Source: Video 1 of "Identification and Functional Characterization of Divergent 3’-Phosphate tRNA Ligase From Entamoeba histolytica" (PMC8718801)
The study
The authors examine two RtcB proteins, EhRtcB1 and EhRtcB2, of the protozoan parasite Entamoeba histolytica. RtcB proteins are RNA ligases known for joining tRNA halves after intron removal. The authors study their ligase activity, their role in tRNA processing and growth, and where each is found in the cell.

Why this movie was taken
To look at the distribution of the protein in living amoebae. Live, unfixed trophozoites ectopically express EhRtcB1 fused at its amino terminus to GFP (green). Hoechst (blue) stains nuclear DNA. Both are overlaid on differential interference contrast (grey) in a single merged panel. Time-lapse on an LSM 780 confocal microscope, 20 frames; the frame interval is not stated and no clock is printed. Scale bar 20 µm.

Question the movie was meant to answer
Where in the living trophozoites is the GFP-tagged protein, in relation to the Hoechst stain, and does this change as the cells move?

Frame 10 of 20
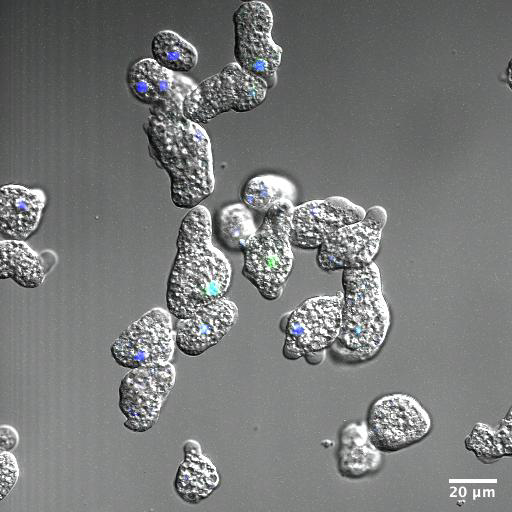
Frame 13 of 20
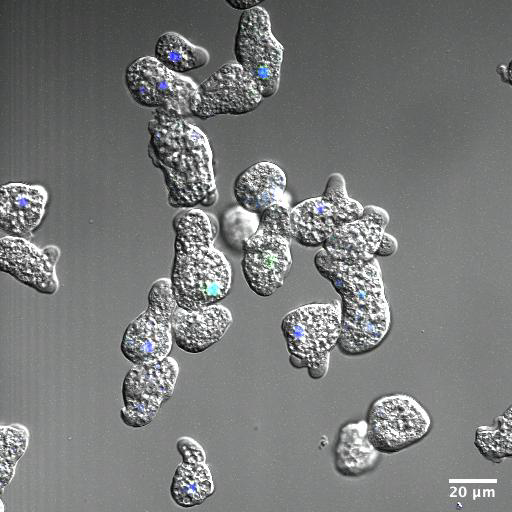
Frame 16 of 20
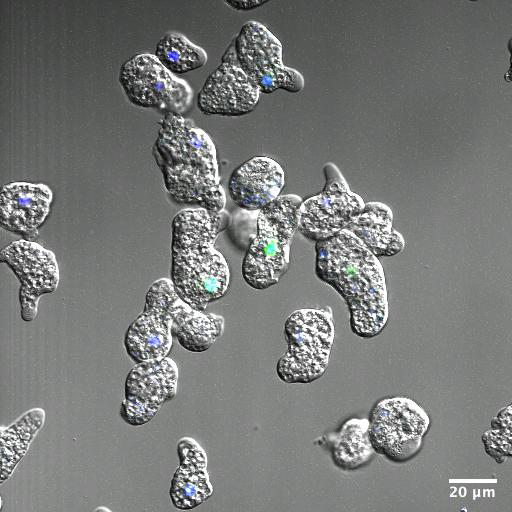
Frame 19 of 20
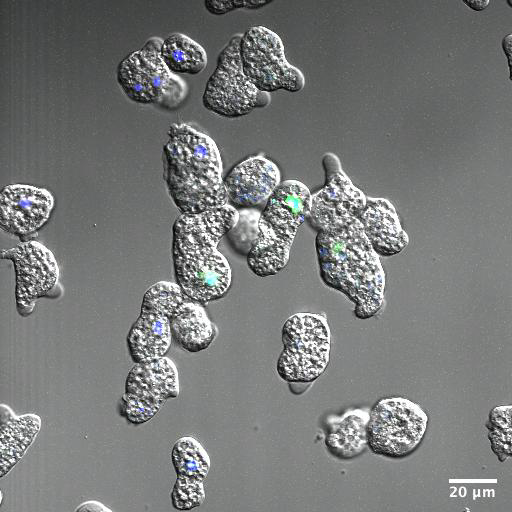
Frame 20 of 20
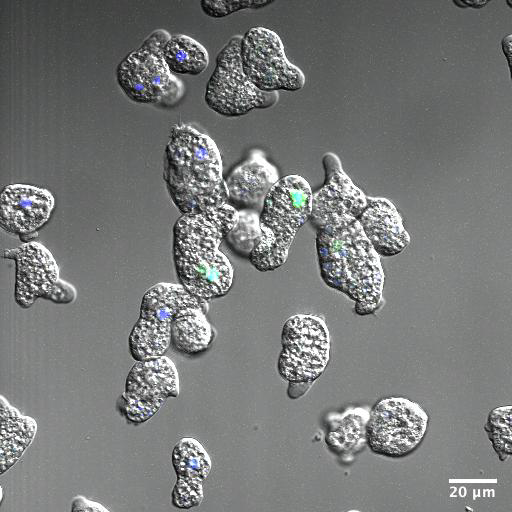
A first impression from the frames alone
Nucleus lags behind a filled lobe, then crosses the cell in a few frames. Frames: granules fill the lobe by about frames 8-10 while the GFP body stays behind. In frames 16-19 the body, now Hoechst-positive, accelerates and covers about 20 µm, far more than the cell outline moves. The cell below the cluster shows a similar delay before its Hoechst body moves in frames 18-20. Inference: the nucleus may be held until flow or rear contraction overcomes a tether or drag, giving stick-then-slip movement. Established: this parasite lacks cytoplasmic microtubules, so microtubule pulling is an unlikely cause.

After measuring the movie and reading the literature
Amoeba nucleus waits, then crosses into lobe
In one moving dysentery amoeba (and more weakly in a second) the nucleus stayed in the back of the cell for many frames after a front lobe had filled, then moved about 21 micrometres in two frames as the rear emptied into that lobe; flow of the cell fluid may have carried it, but whether it was also held back first could not be decided.

The test that would decide the mechanism, whether granules beside the nucleus share its burst, could not be completed, and its readable part came out against simple carriage. The movement itself is real.

In cell 1 the fluorescent body crept at 1-6 px per frame from frame 5 to 17, then moved 19 and 30 px, about 21 µm in two frames, GFP and Hoechst together. Tip, rear and centroid moved only 12-15 px. A neighbouring cell did not shift, so this is not stage drift. A second cell shows a weaker version, with steps of 9 and 14 px at the end. So lag and burst are seen in 2 of 2 cells that the reader named. The body had almost no Hoechst before frame 15, so calling it the nucleus during most of the lag is inference.

Was it held back? While the lobe filled, granules around the body moved at nearly the same small velocity in most frame pairs, so that part of the pause is shared by the rear cytoplasm. The burst coincided with the rear emptying into the lobe at constant total area. In the one high-magnification cell of the same strain the nucleus follows vacuoles into a new lobe almost at once, though it too moves in bursts. These points fit a nucleus carried by intermittent flow.

Other measurements point the other way. From frame 12 to 18 the body outran nearby tracked granules in 6 of 6 pairs. In the first fast step, surrounding texture matched best with no shift, and rear emptying gives a mean flow of only about 3 px against 19. Lobe texture was scrambled in the burst, but an upper neighbour's also degraded, so focus may contribute. Static cell edges, cytoplasm above and below the plane, and unmeasured height could explain these without a tether. In the second fast step granules cannot be followed.

The source paper uses the films only for localisation. The nearest work opened measured quiet-then-burst, pressure-driven streaming in this species while neglecting the nucleus; related work links pressure gradients to filling of protrusions. What is left as new is the nucleus's own lag, in two cells. I judge carriage by flow about 60% likely and holding by tether or drag about 20%. Timed, faster imaging of nucleus and vacuoles in three dimensions would settle it.

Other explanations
1. Nucleus held by a tether or drag, then slipping (the reader's reading): about 20%. For: body outruns nearby texture in 12→18 and outruns projected flow. Against: shared slow movement in frames 1-12; no delay in the Video_2 cell. No tether, F-actin or myosin marker exists, so the holding cause is untested.
2. Nucleus blocked at the neck and squeezed through, with no tether: about 10%. For: rear position, constricted neck. Against: the neck was already about 36 px (15 µm) wide in frame 16, against a body roughly 12 px across (area about 110 px2).
3. A different body or a focus change rather than movement: about 10% for the lag part, since Hoechst is absent before frame 15; very unlikely for the jump, where GFP and Hoechst move together.
4. Microtubule pulling: unlikely. PMC5569094 states there are no microtubules outside the nucleus.

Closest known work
Nearest, PMC5569094 (BioFlow; passages opened): in E. histolytica pressure builds while the interior is quiet, then drives material into the bleb; streaming is periodic, 1-10 µm/s, maximum internal velocity up to an order of magnitude above centroid speed. Same: pause-and-burst flow faster than the cell. Differs: actin bulk was measured and the nucleus explicitly neglected. What is left as new: only that the nucleus itself lags and bursts, in 2 cells.
PMC11302856 (passages opened): pressure gradients fill protrusions; streaming faster in longitudinally moving amoebae. Differs: the passages read do not treat the nucleus.
PMC10217974 (passages opened): nothing on nuclear motion found; cites Maugis 2010 on pressure instability (not opened).
PMC6079502 (passages opened): uneven distribution of nuclei when E. invadens giant cells split; not lag and burst.
Not opened, listings only: PMC11790904, PMC7490296 (saltatory soma movement in neurons), PMC9179490 (centrosome and nucleus in Dictyostelium).

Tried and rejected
Granule tracking during the burst: reliable vectors near the body fell from 47 to 9 to 1. As a positive control the method recovered the body's shift around it in frame 2 (0.60 v. null 0.26-0.30), so it works for slow frames only. Particle tracking in Video_2 and Video_4 was too noisy in fast frames. Hoechst step statistics use nearest neighbours with a 20 px cap and cannot rank a 30 px jump. Stage drift rejected: the left neighbour matched at small shifts with 0.71-0.82 in 17-19. Not run: local granule test in cell 2, outline tracing before frame 16, cell height (not recorded).

